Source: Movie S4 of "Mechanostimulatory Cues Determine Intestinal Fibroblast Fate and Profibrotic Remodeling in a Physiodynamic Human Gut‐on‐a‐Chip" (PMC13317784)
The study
The authors grow human intestinal fibroblasts on a porous, elastic PDMS membrane between two microchannels, control fluid flow and cyclic stretch independently, with or without an epithelial layer, and test how these mechanical cues affect the cells.

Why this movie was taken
It follows normal fibroblasts (nFib, primary cells from a healthy donor) cultured without epithelium under continuous apical flow of medium (20 µL/h, shear stress about 0.00133 dyne/cm²). Single panel, unlabelled transmitted-light (phase-contrast-type) time-lapse, no fluorescent marker, 37 °C, 5% CO2. The membrane is coated with collagen I and Matrigel and has a regular array of pores, 10 µm in diameter and 25 µm centre to centre; there is no scale bar. The flow direction in the image is not stated. The legend gives one image every 2 min for about 50 h, but the printed clock (hh:mm) runs from 00:00 to 23:56; how clock zero relates to the start of flow is not stated.

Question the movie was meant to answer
How do the shape, position and arrangement of normal fibroblasts change, if at all, during continuous apical flow?

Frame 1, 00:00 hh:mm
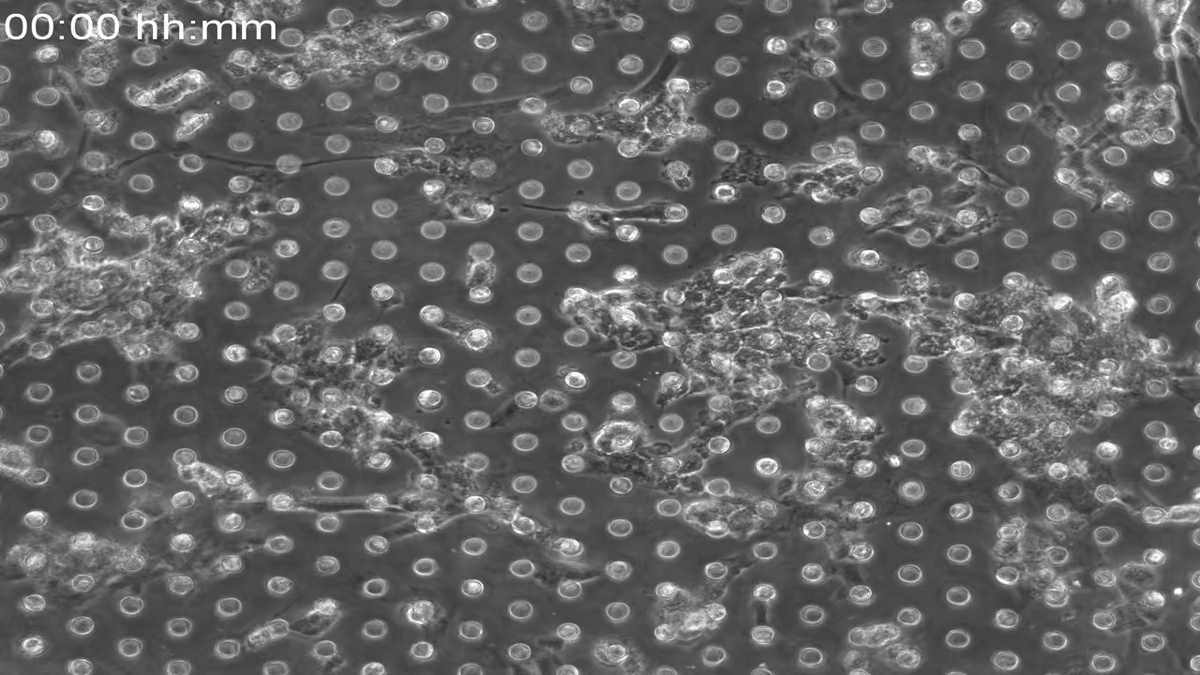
Primary intestinal fibroblasts are living here without their usual epithelial cover, on an elastic membrane whose collagen I and Matrigel coat gives their integrins something to grip. In the gut wall, such cells sit in the lamina propria, secrete and remodel matrix, and pull on it through actomyosin and focal adhesions. They are normally shielded from luminal flow. On a flat substrate, fibroblasts typically spread, become spindle-shaped and crawl, often lining up with neighbours. The experiment asks whether continuous apical flow changes that behaviour. The shear is very weak, more than a thousandfold below the 5 dyne/cm² that aligned cultured endothelium only slightly (PMC12271748), so any response could also come from altered delivery or washout of nutrients and secreted signals.

At clock zero the cells are attached but far from confluent. Most sit in irregular, granular islands with poorly resolved borders, separated by bare membrane where the empty pores show cleanly. A few cells or long processes stretch thinly across several pore spacings, and some run between islands; many of these lie roughly along one axis, but they are too few to show population-wide alignment, and the picture is stretched by about a third along that axis, which exaggerates it. The granularity may reflect crowded, thick or stressed cells, or debris; a single unlabelled frame cannot say which. Nor can it tell whether flow has already acted.

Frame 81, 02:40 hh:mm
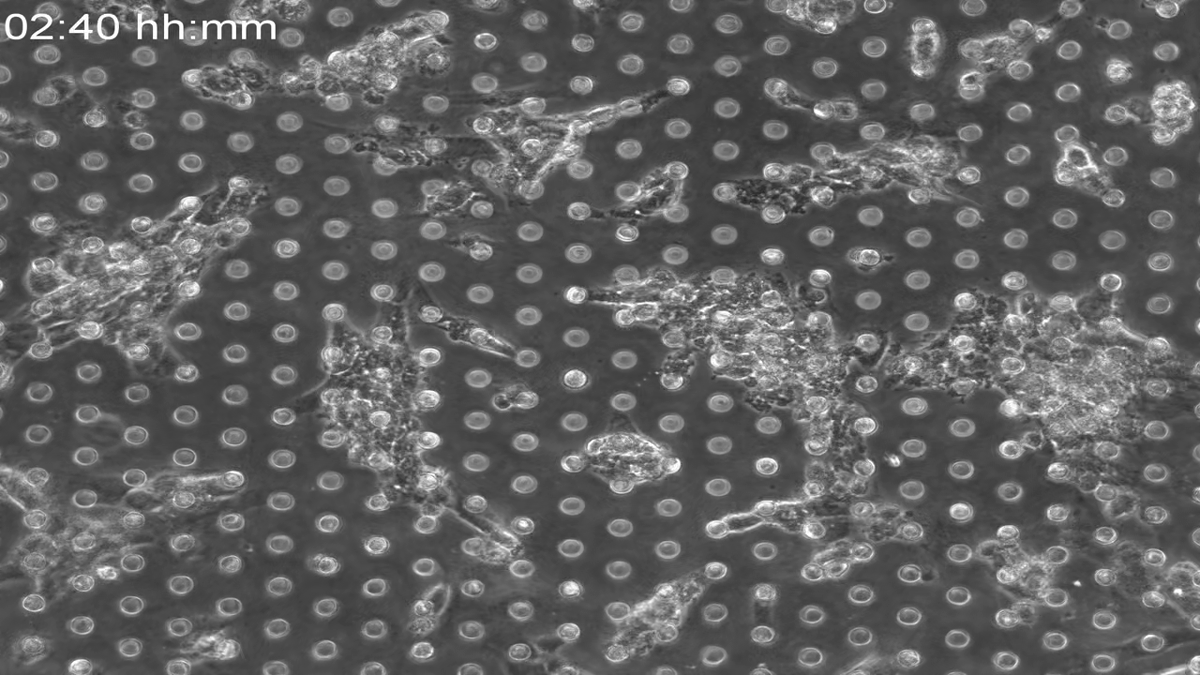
The fibroblasts are actively rearranging, and their islands are drawing into tighter, more angular groups. The central island pulls its ragged flank into a wedge within about 25 minutes, and its tip then stays at the same pore rim through 02:40. Other islands also develop straight or concave edges and points, many ending at pores. This is what actomyosin tension between firm adhesions would produce. Pore rims may serve as anchorage sites, but with 10 µm pores 25 µm apart about half of the solid membrane lies within 5 µm of a rim, so tips would often end there by chance. Several long, thin processes present at clock zero have been withdrawn, and a small cluster below the central island has joined it, while that island's broad link to its neighbour has thinned and opened into a gap.

Such coordinated shape changes make loose debris an unlikely explanation for most of the granular material noted earlier, though crowding or stress remains possible. The islands extend along different axes and are not swept one way, so this looks like cell-driven contraction and migration rather than passive drag. Without a static control, flow's contribution cannot be separated from ordinary rearrangement.

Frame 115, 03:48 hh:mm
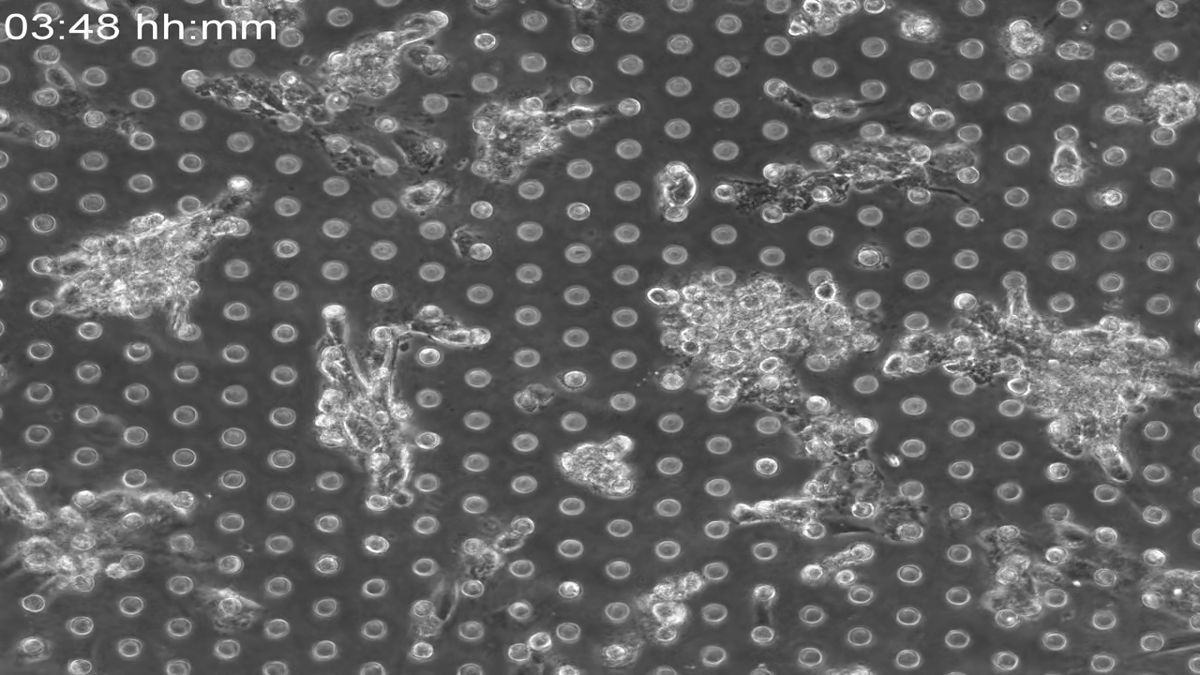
The fibroblasts are losing their outer anchorage and contracting inward, so the islands thicken and shrink rather than spread. The central island's tip holds its place at a pore until at least 02:52, then by 02:56 has let go and sprung back about 24 µm, nearly one pore spacing, reaching about 32 µm by 03:00. So abrupt a recoil after a long hold fits stored actomyosin tension overcoming adhesion far better than crawling, though it does not show that the pore itself was the anchor. The link to the neighbouring island also breaks. Over the next 45 minutes the central island's streaked texture gives way to crowded, bright, round profiles, probably rounded cells or large blebs. So many at once argues against mitosis; stress or weakening matrix attachment is possible, but death cannot be judged.

The small island below loses its far anchor and bunches up, while a spindle-shaped cell above withdraws one end by 03:04 and then rounds. Tips recoil in opposing directions, each toward its own cell mass, which favours internal tension over drag. The fibroblasts show no common alignment, and flow's role remains untested.

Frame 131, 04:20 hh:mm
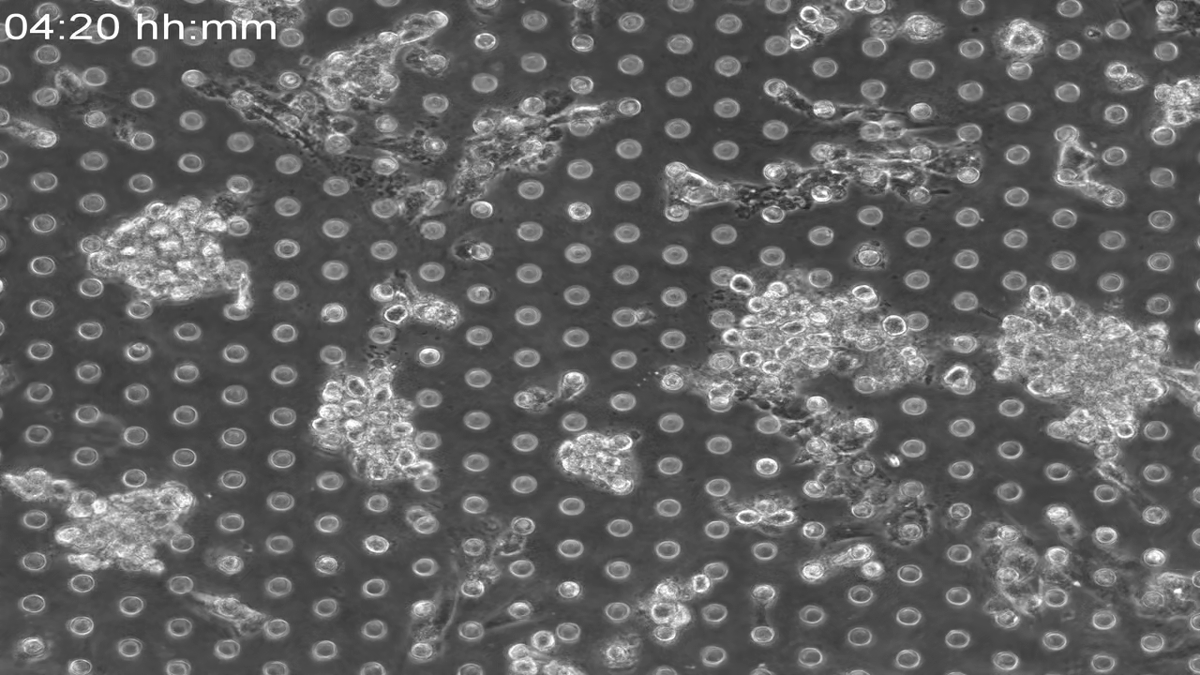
Collapse is spreading from island to island, and each one repeats the order seen in the central island: anchors release first, then the cells round up. The upper-left island drops its outlying points within minutes of 03:48, and the elongated group beside it pulls in its tips by 04:00. Both then become clusters of bright, rounded profiles by 04:20. The right-hand island holds its long arm until at least 04:08, then loses it by 04:16. Staggered, inward recoil fits local adhesion failure under actomyosin tension, with cell–cell cohesion probably holding each cluster together; drag would favour one direction. Dark granular material at vacated sites may be adhesive remnants or torn processes.

The response is not uniform. The previously rounded cell above the centre spreads again and joins a neighbouring strand, while the upper groups stay extended and link up. Rounding is therefore reversible in at least that cell, which weakens death as a general explanation. Stress in the compact clusters, and flow's role, remain unresolved.

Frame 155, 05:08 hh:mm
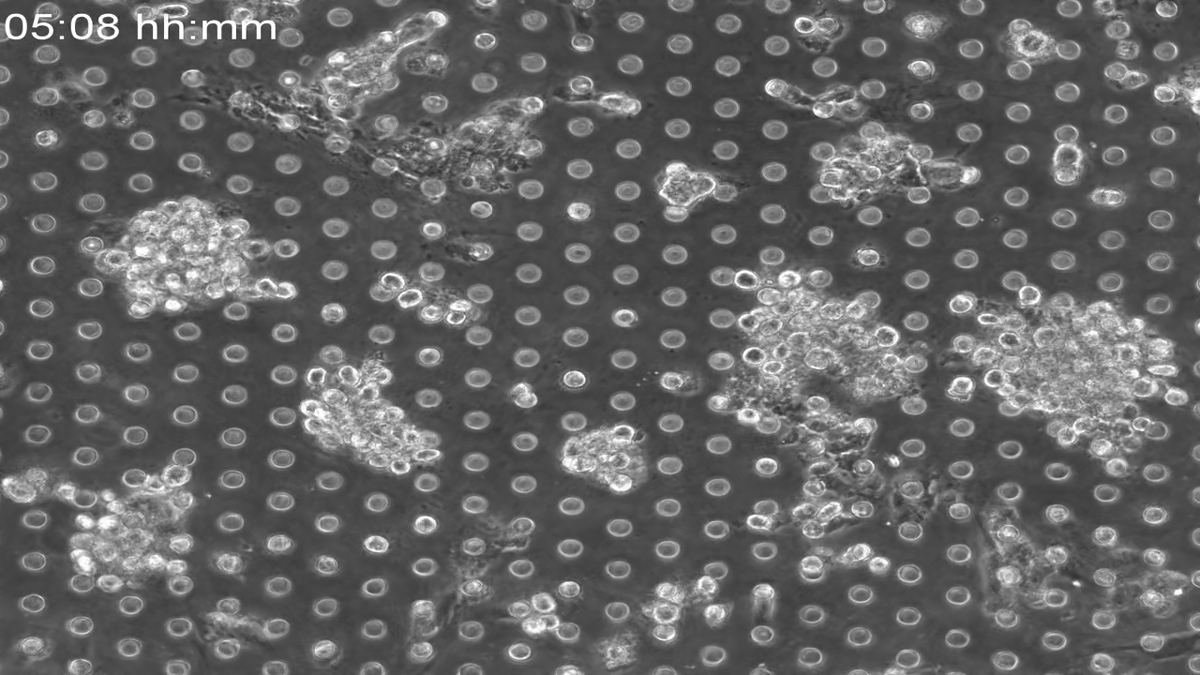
The collapse has reached the groups that were still stretched, and the fibroblasts have now lost most of their long-range anchorage. The upper-right strand stays taut until about 04:44, then parts near one end. By 05:08 its two pieces have drawn apart into separate compact bodies. Recoil in opposite directions from one break again points to stored actomyosin tension rather than drag. One piece includes the cell that had re-spread, so that recovery was brief. The V-shaped upper-left groups are also shortening, more slowly and with parts still extended.

The right-hand island has lost its outer extension by 04:44. Its opposite margin then loosens outward as individually visible round cells, and the lower-left island frays similarly. This qualifies my earlier emphasis on cohesion: cell–cell contacts now seem to be weakening at the edges, or relaxed cells are simply bulging apart. Most rounded cells stay put, so some attachment remains. Nearly field-wide rounding suggests a shared stress or weak adhesion, but neither death nor a flow effect is shown.

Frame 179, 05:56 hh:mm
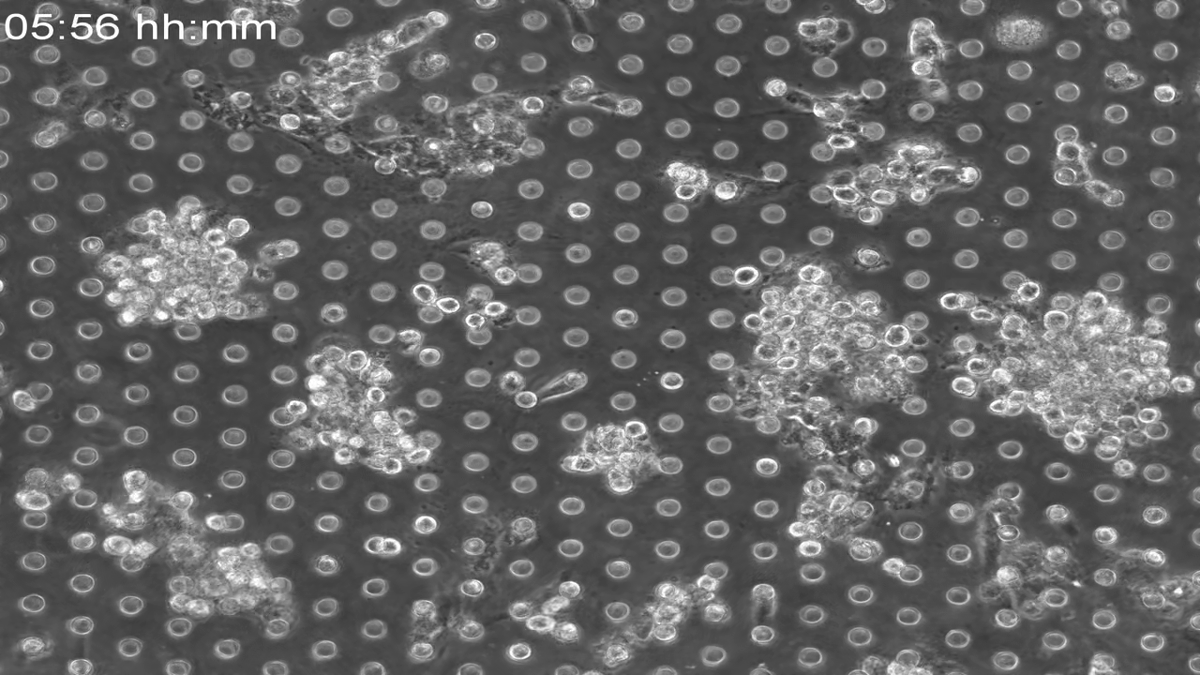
The fibroblasts are still contractile and motile after rounding, and the collapse is giving way to local reorganisation. The clearest case is the lower-left island. From about 05:16 a flatter, streaked cell or small group just below it draws nearer, and by 05:40 it touches the island's lower edge. Within the next 16 minutes the rounded mass redistributes toward that contact, leaving two lobes joined by a thinner bridge. New cell contacts probably let a still-adherent partner pull on, or guide, the loosely held cells.

Neighbouring islands stay in place while their margins loosen, and the upper-left groups remain extended, so flow pushing everything downstream is an unlikely explanation; local drag on weakly held cells cannot be excluded. Between the islands, an elongated cell appears beside rounded ones by 05:40, suggesting some adhesion persists or is being rebuilt. Together these argue against widespread death by now, though individual viability is unknown. They also temper my earlier picture of a nearly field-wide loss of anchorage.

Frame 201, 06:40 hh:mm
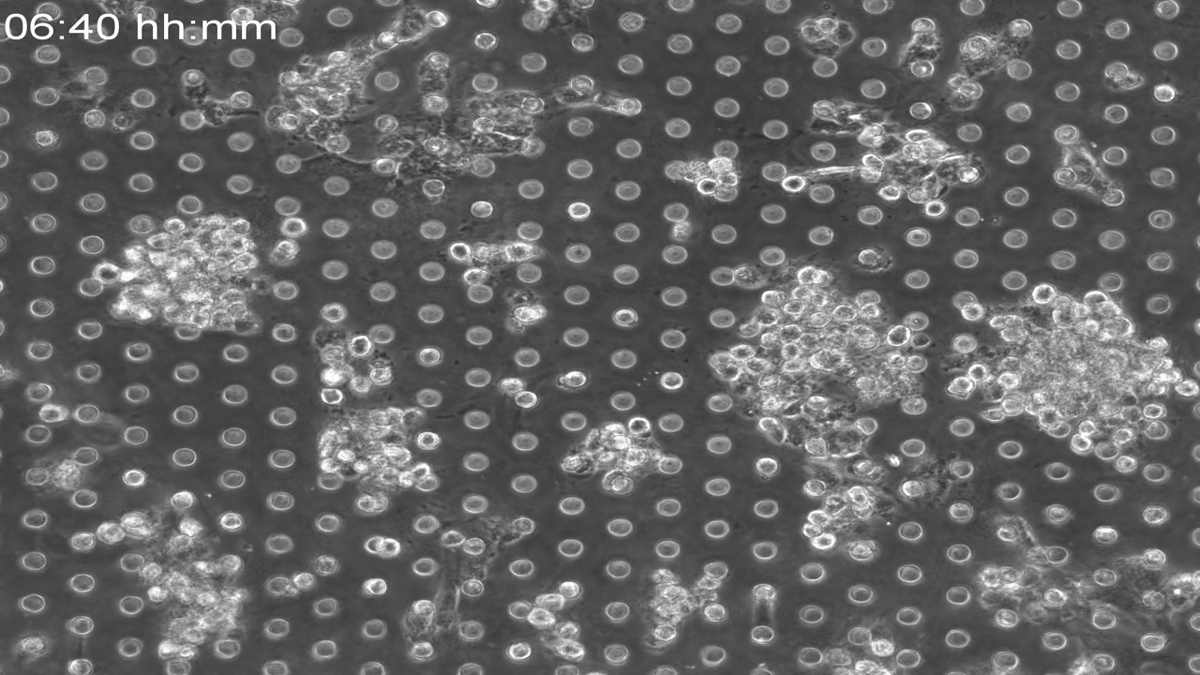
The fibroblasts are now splitting islands at their weakest links, probably because contractile pull exceeds the remaining cell–cell adhesion. The left-centre island first thins at its waist over about 06:16–06:32, then parts by 06:40, leaving a small rounded group above a compact mass. The two-lobed lower-left island instead draws its outer lobe inward between about 06:16 and 06:32, leaving a rounded cell behind. In the upper right, a round cell moves more than one pore spacing toward its cluster along a taut process, most quickly after 06:24. The upper-left group is also losing its outer arm, so its slow shortening continues.

The elongated cell I took as a sign of persisting or rebuilt adhesion rounds up by 06:24, so its attachment was temporary. Yet a beaded group at the right flattens into a broader, triangular form, and a neighbour above extends, so some cells still spread. Movements remain local and differently directed; flow's contribution is unresolved.

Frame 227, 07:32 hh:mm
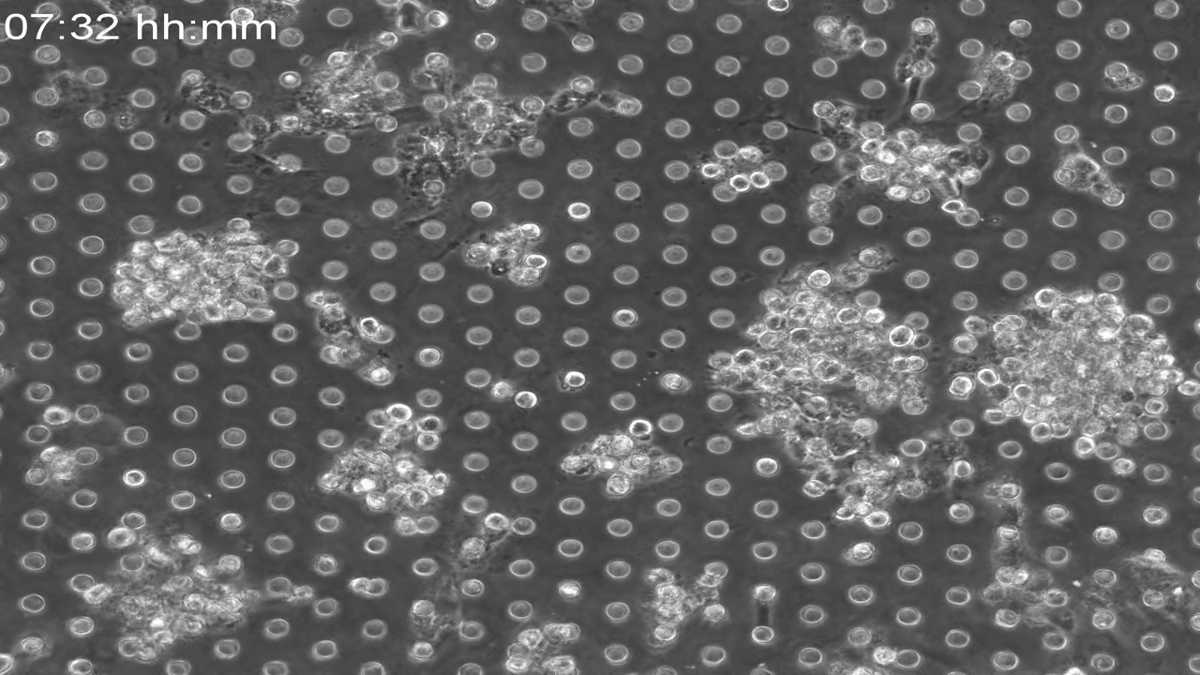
The fibroblasts are now exchanging partners: some clusters fuse while the last stretched group breaks up. Two small groups above the centre are one compact cluster by 06:56, and the large left island takes in its satellite cells. The central island's lower lobe closes its narrow junction by 07:12 and becomes broadly continuous with the main mass. Residual adhesion and short protrusions could let cells meet, with contractility then drawing them together.

At the left-centre split, rounded cells lie in the gap at 07:12 and are against the lower mass by 07:24, probably transferred from the upper group. So splitting, which I stressed at 06:40, is only half of a continuing turnover of contacts.

The upper-left group keeps its outer arm until about 07:12, then loses it by 07:24 and divides into compact clumps, again suggesting tension outlasting adhesion. A top-right cell extends thin processes, so spreading persists locally. Movements lack a shared direction, and flow's contribution remains unresolved.

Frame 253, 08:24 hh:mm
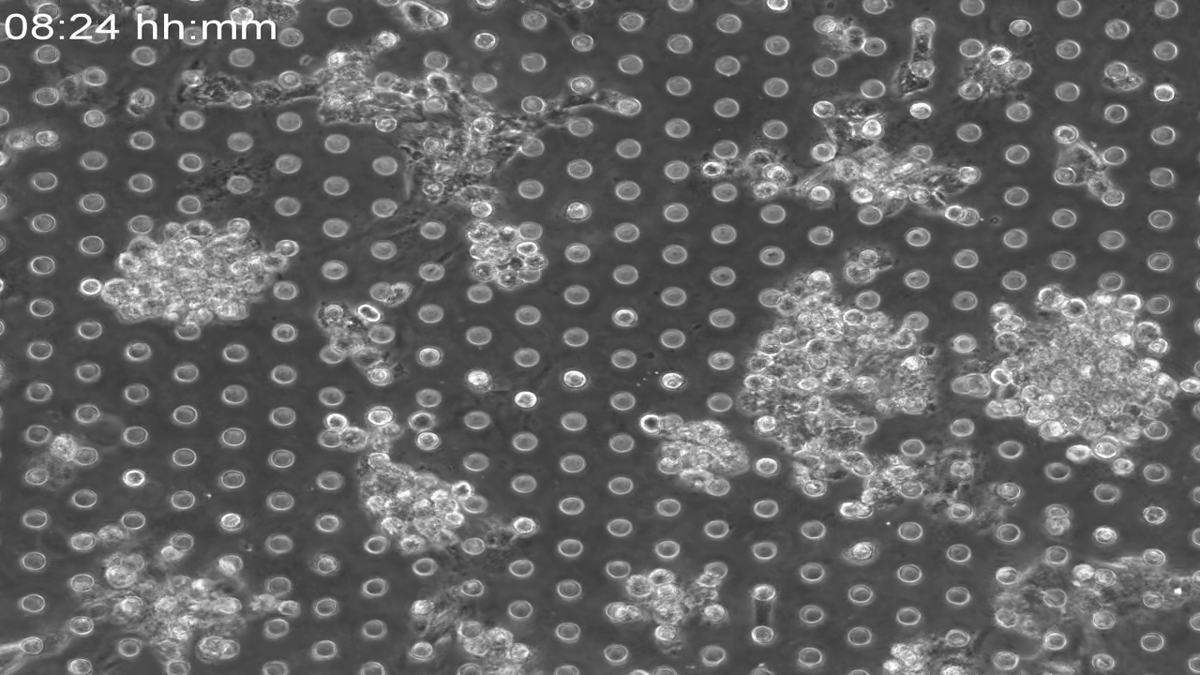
The fibroblast clusters are now moving as cohesive bodies, probably because rear anchors release while contacts on another side hold. The small island left of the central one withdraws its far arm and compacts by 08:00, then stays within about 1 µm of one place until 08:20. By 08:24 it has jumped about 25–30 µm, at least one pore spacing, toward the central island, with a round cell trailing. Covering that distance in four minutes or less is too fast for ordinary fibroblast crawling and suggests adhesion failure under tension, although no pulling process is resolved.

The left-centre island moves more gradually toward an adherent cell that reoriented below it by 07:52, and reaches it by about 08:16, shedding rounded cells behind. This repeats the partner-guided movement seen at 05:56. Both clusters move broadly the same way, so flow drag on loosened cells is possible, but a single cell nearby shifts oppositely onto a pore.

The upper clusters extend and reconnect, and the lower-right group spreads flatter. The 07:32 breakup at upper left was therefore not final: adhesion is being rebuilt locally.

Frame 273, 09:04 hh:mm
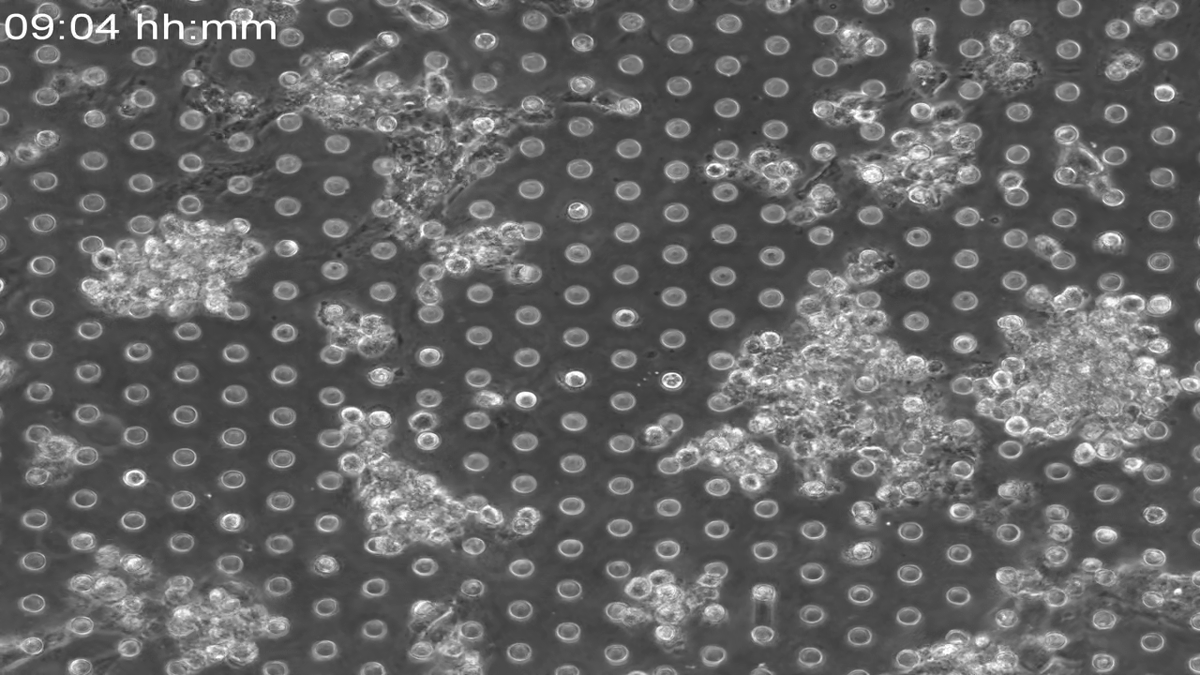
The central fibroblast island is fusing with its neighbours and redistributing its cells, probably because adherent partners give loosely held cells something to pull on or follow. The notch between its main mass and the flatter group below persists until about 08:48, then closes by 08:56. The upper right flank withdraws at the same time, so cells seem to shift into the gap rather than simply spread. By 09:04 the island is broader and tapers to a point at a small cell pair above it. The small island that jumped at 08:24 has opened into distinct cells and reaches the central margin, or nearly so.

The upper-right cluster does the opposite: it withdraws its extensions, compacts, and leaves a spindle-like cell and a small group behind, so its reconnection was temporary. The large left island holds its inner anchor until about 08:56, then recoils away from it by 09:04. The opposing movements again favour local tension over a common push by flow, though drag on loosened cells remains possible.

